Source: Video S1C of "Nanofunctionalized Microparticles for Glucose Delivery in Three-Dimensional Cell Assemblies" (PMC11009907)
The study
The authors coat PLGA microparticles (average diameter 50 µm) with mesoporous silica nanoparticles (MSNs), which can be loaded with glucose, and culture them together with human mesenchymal stem cells (hMSCs) in 3D.

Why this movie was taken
It is part of the basic description of hMSCs cultured with MSN-coated PLGA microparticles; companion movies show hMSCs alone and hMSCs with uncoated PLGA. About 5000 cells per well were seeded with microparticles in an array of round-bottom polycarbonate microwells with a non-adherent coating; several wells are in view. Live fluorescence microscopy, one image every 30 min for 48 h. Green: cell cytoplasm (CellTracker Green CMFDA). Red in the legend, orange-yellow in the on-screen label and overlay: MSNs labelled with ATTO647N-maleimide. Elapsed hours are printed at top right. No scale bar is visible; the nominal microwell outer diameter is about 550 µm. The last frame is black apart from the clock.

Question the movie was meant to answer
How do the cells and the coated microparticles in each microwell behave over 48 h, and on what time scale?

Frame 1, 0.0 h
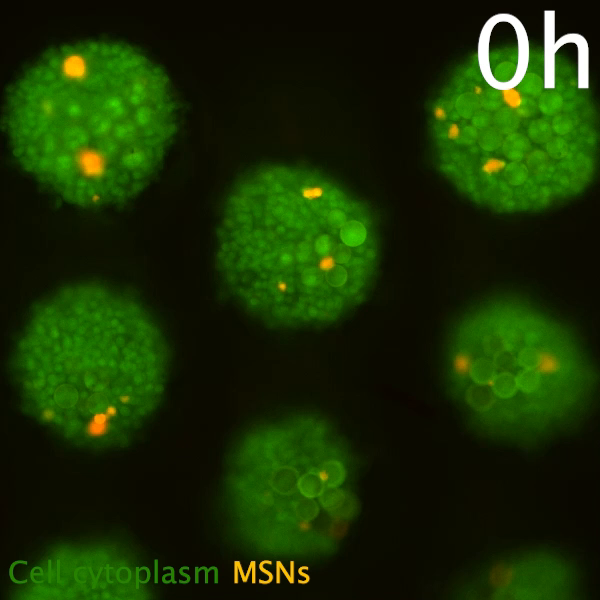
Human mesenchymal stem cells normally spread on a substrate, but these non-adherent, round-bottom wells leave them little to grip except each other and the particles. In other MSC aggregates, cadherins and integrin-bound matrix first link the cells, then actomyosin contraction pulls the loose mass into a compact spheroid. The experiment asks whether this assembly still proceeds with PLGA particles, each two to three cells wide, mixed in, and whether cells carry the MSN-coated material inward, where a glucose depot would matter most because diffusion limits supply there.

At 0 h the cells have settled but have not visibly compacted: in the better-focused wells, CellTracker resolves many small, rounded cells in a broad, grainy layer with a loose edge. CellTracker reports cytoplasm retained by cells that were metabolically competent at loading, so most probably entered the wells viable.

The larger smooth spheres are most likely the microparticles, lying among or over the cells; their glow in the cell channel probably reflects scattered light, PLGA autofluorescence or adsorbed dye. The number in view varies greatly between wells, so loads may differ, although particles on the hidden side cannot be counted. MSN signal sits in compact patches rather than an even shell around every sphere, suggesting patchy coating or clumped nanoparticles.

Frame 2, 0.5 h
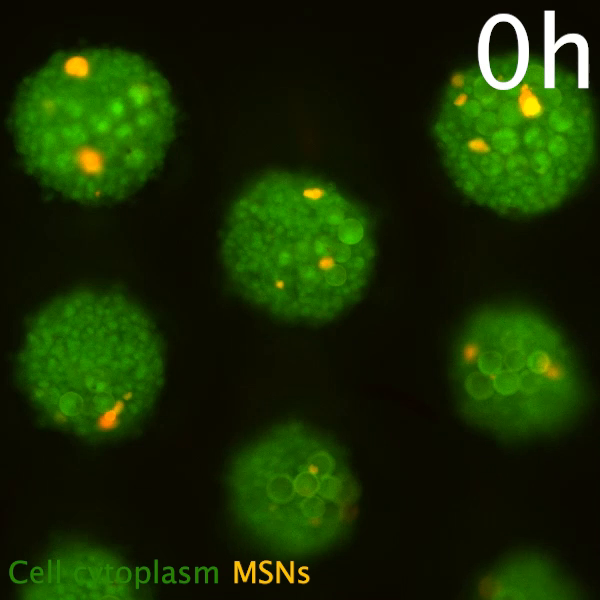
The cells have begun drawing together: every well-imaged mass is about 6–8% narrower after half an hour, and cells remain individually visible. Early cell-cell adhesion and cortical tension could produce this, but so could continued settling into the curved well, so half an hour alone does not establish active compaction.

The aggregates are also mobile as units. In the particle-rich upper-right well, the MSN patches have swung round together by about 30°. This suggests that the particles and perhaps the cell layer beneath turn as a linked mass on a wall that gives little grip. Other wells turn less, in either direction, and two hardly turn, which argues against stage movement. Uneven cell pulling or asymmetric settling of heavy particles could supply the torque; local fluid motion remains possible.

MSN patches mostly travel with this turning, so nothing yet shows cells drawing them inward.

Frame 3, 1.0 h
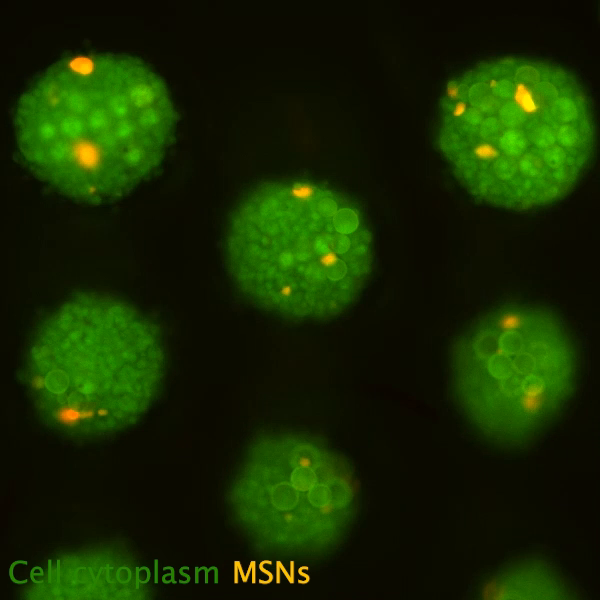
The cells are continuing to draw together: most of the better-focused masses narrow by several more percent, with the clearest change in the central well, where the margin also becomes smoother. A second step in the same direction favours active compaction through cell-cell adhesion and actomyosin tension, though settling can still contribute. Individual cells remain visible, and some hang loosely at the upper-left mass's rim, so cohesion is incomplete.

In the upper-left and central wells, the cell edge has retreated toward a peripheral MSN patch that itself hardly moves inward. The coated material is therefore not yet being buried, and may be only weakly held by the contracting cells.

Rotation continues, fastest at about 60° in the right-hand well, where MSN patches and spheres keep their spacing and so turn as one linked group. The mass at left turns nearly 50° the same way, the lower one about 30° the opposite way, and the upper two barely turn. Each mass thus behaves independently, but whether cells supply the torque remains unresolved.

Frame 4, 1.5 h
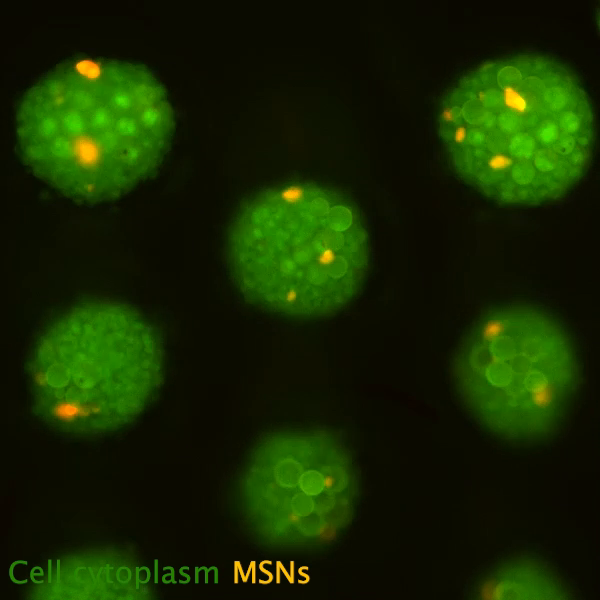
The cells are still pulling the masses together at nearly the same pace: all six tighten by about 2–5%, and fewer cells hang loose at the upper-left rim. The particle-rich upper-right mass narrows by nearly 3%, within the range of the others, so its many visible PLGA spheres do not yet measurably slow compaction; this is one well over one interval.

The two MSN patches of the upper-left mass lie about 5% closer, but the two widely separated patches in the central mass do not, although its edge has retreated. Coated material at the margin is therefore not consistently gathered inward, and nothing shows it being engulfed.

Rotation changes within each mass. The lower one turns about 70° with its spheres keeping their spacing, so adhesion or packing already locks them into one group. The upper-right mass, which turned little before, turns about 20–25°, while the left one almost stops. Such independent, intermittent turning fits shifting cell traction or slippage, though local flow is not excluded.

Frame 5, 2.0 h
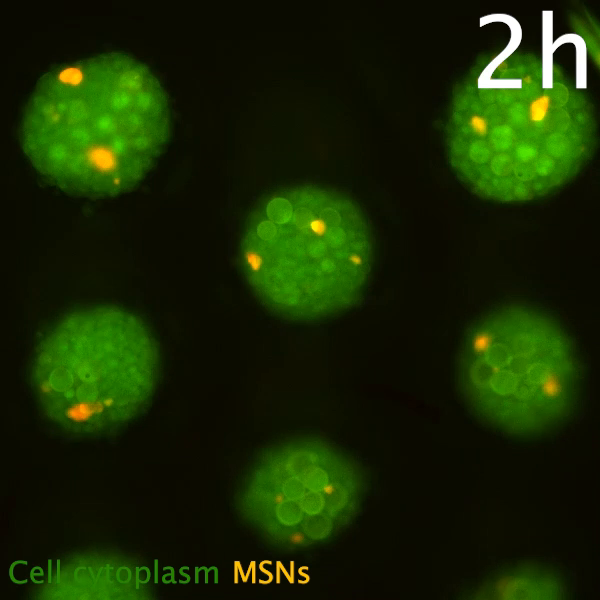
The cells go on tightening the masses without slowing, by about 3–7% in this half-hour, and each aggregate now turns substantially as one body. The central mass rotates about 90° in half an hour; its three MSN patches and neighbouring spheres keep their spacing, so particles and cells are mechanically linked. The upper-right mass turns about 60° and the lower one about 30°, both opposite to the centre; the other three turn roughly 15–20° in the central mass's direction.

If the spheres are about 50 µm across, the central rim moved around 200 µm, or 6–7 µm per minute. MSCs typically crawl at below 1 µm per minute, so passive drive, such as local flow or shifting balance on a slippery wall, now looks likelier than the cell traction I favoured.

The central cell margin retracts about 4% while MSN spacing hardly changes, so contraction so far is removing slack between cells more than gathering coated material inward. After only two hours the masses are already about 15–20% narrower than at the start. Peripheral MSNs in the upper-right mass lie behind the clock, so nothing suggests they were engulfed.

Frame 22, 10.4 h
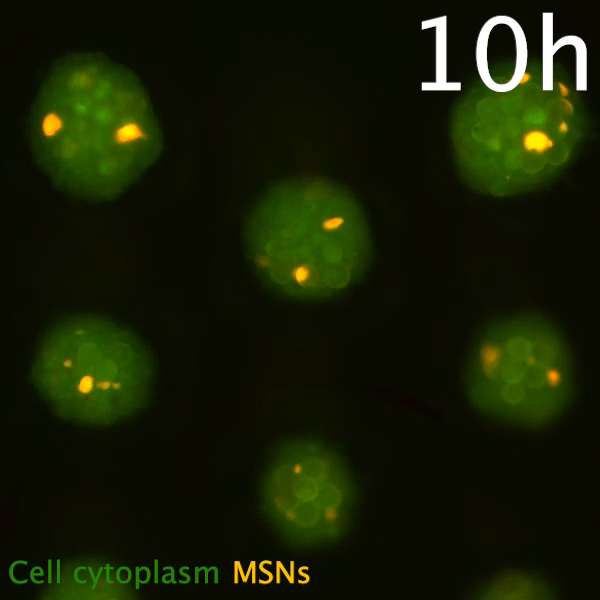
The cells have consolidated into cohesive microtissues: grainy rounded cells have largely blended into smoother surfaces, and all six masses are about 8–12% smaller across. Most of that narrowing comes before about 5–6 h; several masses then barely change until 10 h, so the fast phase of compaction is over. Over these hours sustained adhesion and actomyosin tension explain it better than settling. The upper-left mass becomes angular, probably where contracting tissue drapes over rigid spheres.

Every mass keeps turning on the way, typically 15–40° per half-hour and in no shared direction; the upper-left one swings more than 60° between 2 and 2.5 h. The net change of pose therefore hides repeated turning and rolling.

The two upper-left MSN patches are about 10% closer together, suggesting that contraction now carries coated material with it. In the left mass, a rim patch now lies near the middle, but this need not mean burial: near 10 h the central mass rearranged its visible patches and spheres within half an hour, probably by rolling over.

CellTracker is over a third dimmer while MSN patches stay bright. It fades over the same hours in the companion cultures without MSNs, so bleaching or dye loss is likelier than harm from the particles; this alone does not show death.

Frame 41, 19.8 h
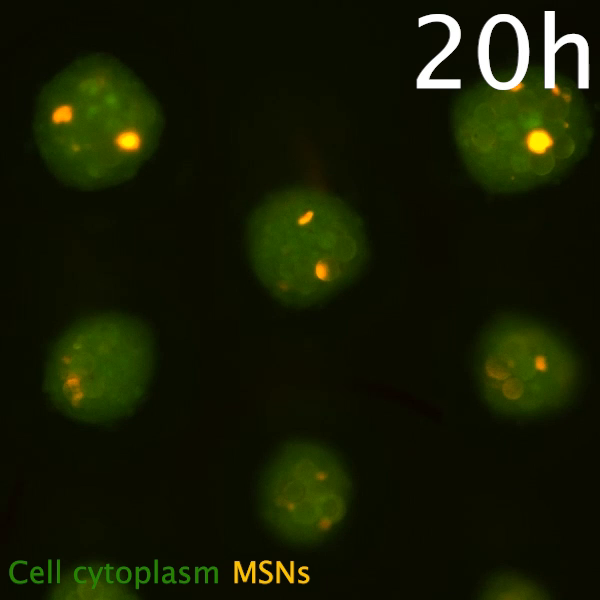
The cells are now mostly holding the microtissues compact: most masses are only about 3–8% narrower after nine more hours, and the particle-rich upper-right one hardly changes. Contractile tension is probably approaching balance with the resistance of packed cells and PLGA. In the upper-left mass, the two MSN patches lie another 10% or so closer together and its outline is rounder, so the cells still seem to draw coated material along, although a tilt would also shorten the spacing.

The microtissues can still turn and roll as whole bodies. The left one turns a largely smooth, particle-poor face to view, with its MSN cluster now at the side. Its bright central patch is gone from view, which supports rolling over burial.

In the right and central masses, MSN signal caps or partly covers individual spheres. This favours patchy coating still attached to PLGA, though nanoparticle clumps stuck to the spheres remain possible. CellTracker dims slightly further, without visible cell shedding or breakup.

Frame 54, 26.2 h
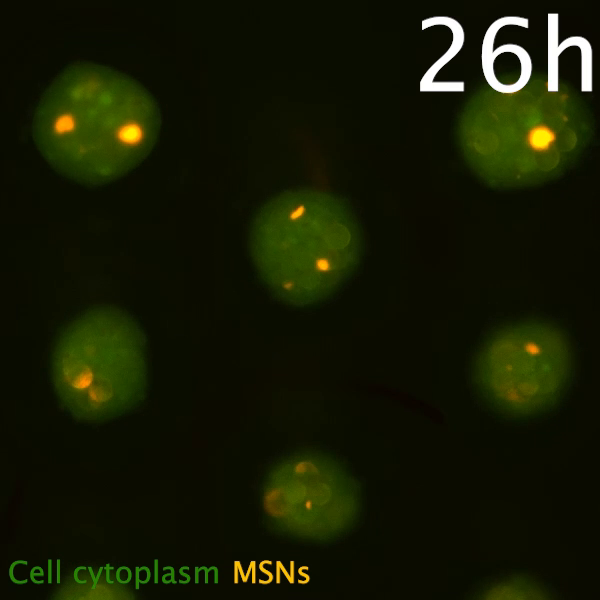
The cells are still tightening the microtissues slowly: all six lose about 3–6% of their mean width over six hours, no less per hour than in the preceding nine. This weakens my suggestion that tension was close to balance. The left microtissue has become oval, so tension may be uneven around stiff PLGA, although rolling could also present a different profile.

The right microtissue turns most, swinging back and forth by up to about 60° within half an hour. Near 22 h one of its spheres shows a fully labelled disc; half an hour later the sphere in that place is only half covered, so it is probably the same particle turned to a barer side. The left and lower microtissues roll mostly before about 24 h, then nearly hold their pose. The left one brings MSN-bearing spheres from its rim toward its visible face, with crescents of signal following the curved surfaces. This strengthens the case for rolling over burial and for incomplete coating on PLGA.

In the upper-left mass the two MSN patches are another 6% closer, but in the central one they are about 6% farther apart as the mass narrows. Tilt must therefore explain some spacing changes, so I was too confident that shortening showed cells drawing coated material along. The upper-right mass keeps its MSN arrangement, including rim patches, and no microtissue breaks up.

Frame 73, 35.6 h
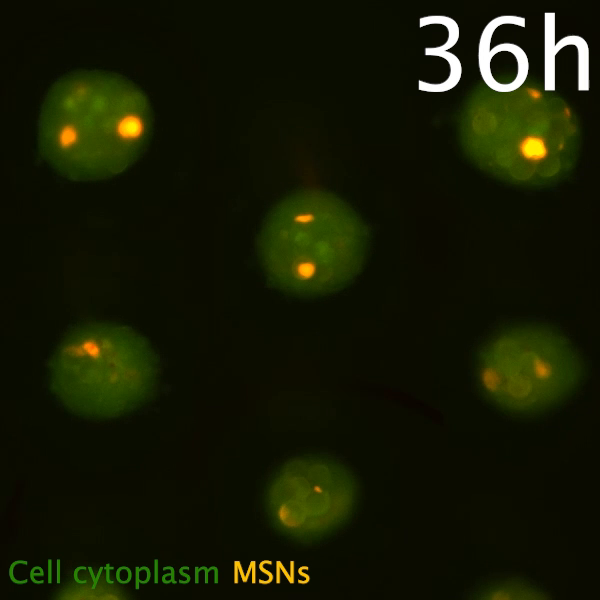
The cells are still tightening most microtissues at the same slow pace: the upper-left, upper-right, central and lower ones lose about 3–6% of their mean width over nine hours. The upper-left one shortens along both axes, which rolling of an irregular body explains less easily than contraction. The left and right ones shorten along one axis while widening along the other, so they are mainly rolling or reshaping.

Whole-body turning continues. In the central microtissue, the third MSN patch and the prominent sphere leave view between about 30 and 31 h while two patches remain; in the left, crescents give way to an irregular MSN cluster that still shifts within half an hour late in the interval. The upper-right one turns some 35° in the last three hours.

The upper-right microtissue keeps MSN patches along its rim, with PLGA spheres bulging at its margin, so coated material has not all been drawn inward. Faint specks or small projections now border several microtissues, perhaps a few loosening cells or debris, but each remains cohesive.

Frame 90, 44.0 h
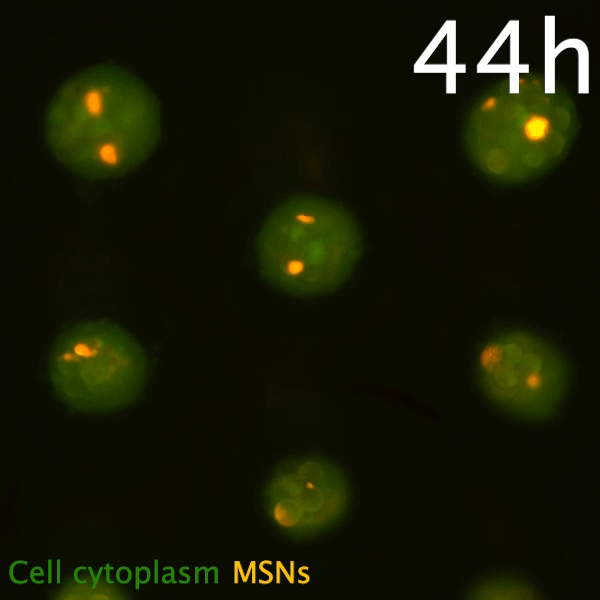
The cells hold cohesive microtissues that still tighten slowly: all but the upper-left one lose roughly 4–6% of their mean width over eight hours. The upper-left one is, if anything, 1–3% wider, and it widens in the same half-hour in which it turns, so part of its earlier narrowing may have reflected the profile then in view.

Cells and particles turn as one body, and a turn can be abrupt after hours of rest. The upper-left microtissue, almost still for more than ten hours, swings about 80° between about 38.6 and 39.1 h. Its two MSN patches appear about 10% closer in that one step although the tissue has not shrunk, which favours tilting over inward transport. The upper-right one rotates 60–70° in smaller steps, its bright MSN mass, rim patches and a pale sphere keeping their spacing within several percent. The right one turns about 40° the other way, while the lower one ends near its starting pose.

From about 43 h all poses nearly hold, so turning is episodic. The faint peripheral specks have not progressed to visible shedding. MSN patches remain discrete, but their depth, and any glucose release, cannot be read here.

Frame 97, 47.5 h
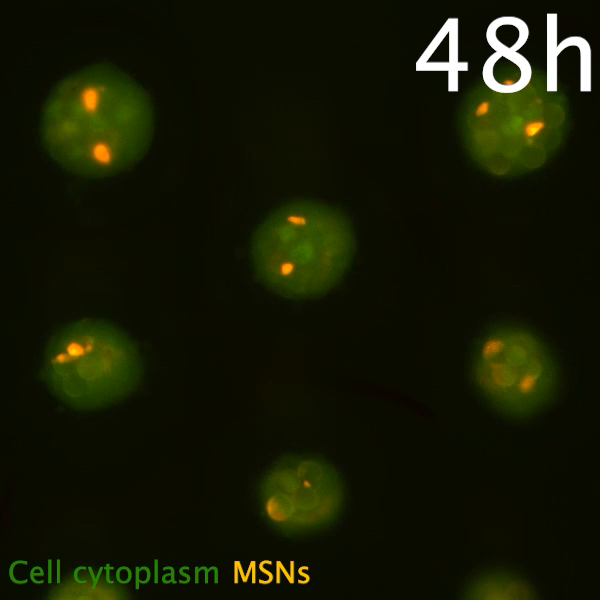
The cells have little left to do that shows in this short interval: the outlines change by 0–4% in three and a half hours, with most within about 2–3%. That is no slower per hour than the drift since 10 h, so slow tightening may still be going on and a true plateau is not established.

Turning is now slight, a few degrees per half-hour in every microtissue. The upper-right one rolls between about 44.5 and 45 h, then nearly holds; its large MSN mass changes from a round to a wedge-like profile and more PLGA spheres appear at its lower margin. The right one tilts slightly between about 46 and 46.5 h, almost without turning in plane, and MSN signal appears on another sphere. Coated material thus comes into view with whole-body rolling, without visible particle loss.

Across 48 h, close to half of the narrowing came within 2 h and about two thirds by 10 h; slow tightening followed, while turning occurred within half-hours and grew rarer and smaller. Neither cell viability nor glucose delivery is established here.

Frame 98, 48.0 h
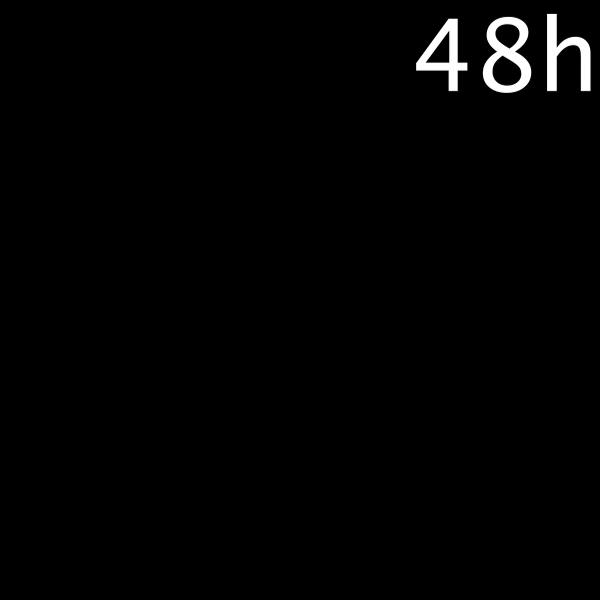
The microtissues cannot be followed over this last step, because the frame holds no image data. CellTracker, the MSN label, the faint well background and even the printed legend vanish together, leaving only the clock. Cell death or dye leakage would not also remove the ATTO647N signal bound to the silica, so this blank says nothing about viability, particle loss or glucose release.

The last biological evidence is therefore the preceding view, whose own clock already reads 48 h: six well-imaged, cohesive microtissues with PLGA spheres and discrete MSN patches still associated with them. My summary then still stands: the cells compacted over hours, mostly within the first ten or so, while whole bodies rolled in episodes within half-hours. Adhesion and contractility probably held cells and particles together, but what drove the rolling, and how deep the coated material sits, remain unresolved.

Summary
Human mesenchymal stem cells, unable to spread on the non-adherent wells, assembled with the PLGA microparticles into cohesive microtissues. At 0 h they formed broad, grainy layers of rounded cells. The masses were already 15–21% narrower by 2 h and about 26% by 10 h, when individual cells had blended into smoother surfaces; the fast phase ended near 5–6 h. Slow tightening then continued, to about 29% at 20 h, 35% at 36 h and 39% at 47.5 h, without a clear plateau. In other MSC aggregates, cadherin and integrin adhesion followed by actomyosin contraction drives this, and in epithelial lines spheroids need intact actin [PMC6361217]; here the mechanism is probable but unmeasured, and early settling may contribute.

The particles stayed with the cells, without visible loss. MSN patches and spheres often kept their spacing as whole masses turned, so cells and particles are mechanically linked. Turning averaged about 25° per half-hour in the first 10 h (about 90° in the central mass by 2 h), then fell to a few degrees by the end, with late abrupt exceptions such as an 80° swing of the upper-left mass near 39 h. The 48 h frame contains no image.

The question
The movie largely answers this. Cells and particles form a joint mass from the start, make nearly half of their narrowing within 2 h and about two thirds by 10 h (compare 0, 2.0 and 10.4 h), then tighten slowly to the end (19.8, 35.6 and 47.5 h). Particles remain associated throughout, and some MSN signal stays at or near the visible rim.

The companion movies follow almost the same course: cells alone are about 15, 25 and 38% narrower at 2, 10 and 47.5 h, and cells with uncoated PLGA about 17, 24 and 38%. Neither PLGA nor the MSN coating therefore visibly slows compaction, within five or six masses per condition from one movie each.

The movie does not show where particles lie in depth, because rolling and inward transport look alike in projection, nor whether cells survive or receive glucose.

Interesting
1. The microtissues turn and roll as whole bodies, in episodes, independently of their neighbours. Cells-only and uncoated-PLGA microtissues do so too, and turning fades with time in all three movies, so heavy off-centre particles are not required. Independence argues against stage movement or one shared flow; local flow, shifting balance during compaction and coordinated cell traction remain. I am confident of the turning but not of its cause. Imaging every minute with tracer beads, with and without blebbistatin, would help separate these.

2. MSN signal is concentrated in patches and, later, crescents on a few spheres, while many spheres show little; in the right microtissue a fully labelled disc becomes a half-covered sphere within half an hour, near 22 h. Glucose supply could therefore be uneven within and between microtissues. The patches and strong crescents far exceed anything on uncoated PLGA, but a faint late glow in this channel also appears in the companions, so weak signal need not be MSNs. Imaging particles before seeding, then cleared microtissues by confocal, would test coating and depth.

3. CellTracker falls by over a third between 2 and 10 h and about half by 20 h, then levels off, while MSN patches stay bright. The companions without MSNs fade in the same way, which argues against an effect of the coating. In flat cultures of human bone-marrow MSCs this dye lost 69% in seven days and metabolic activity was reduced [PMC6593614], so bleaching may have added to dye loss here, and the stain itself is not neutral. Varying light dose, measuring dye in the medium and adding a live/dead stain would distinguish these causes.

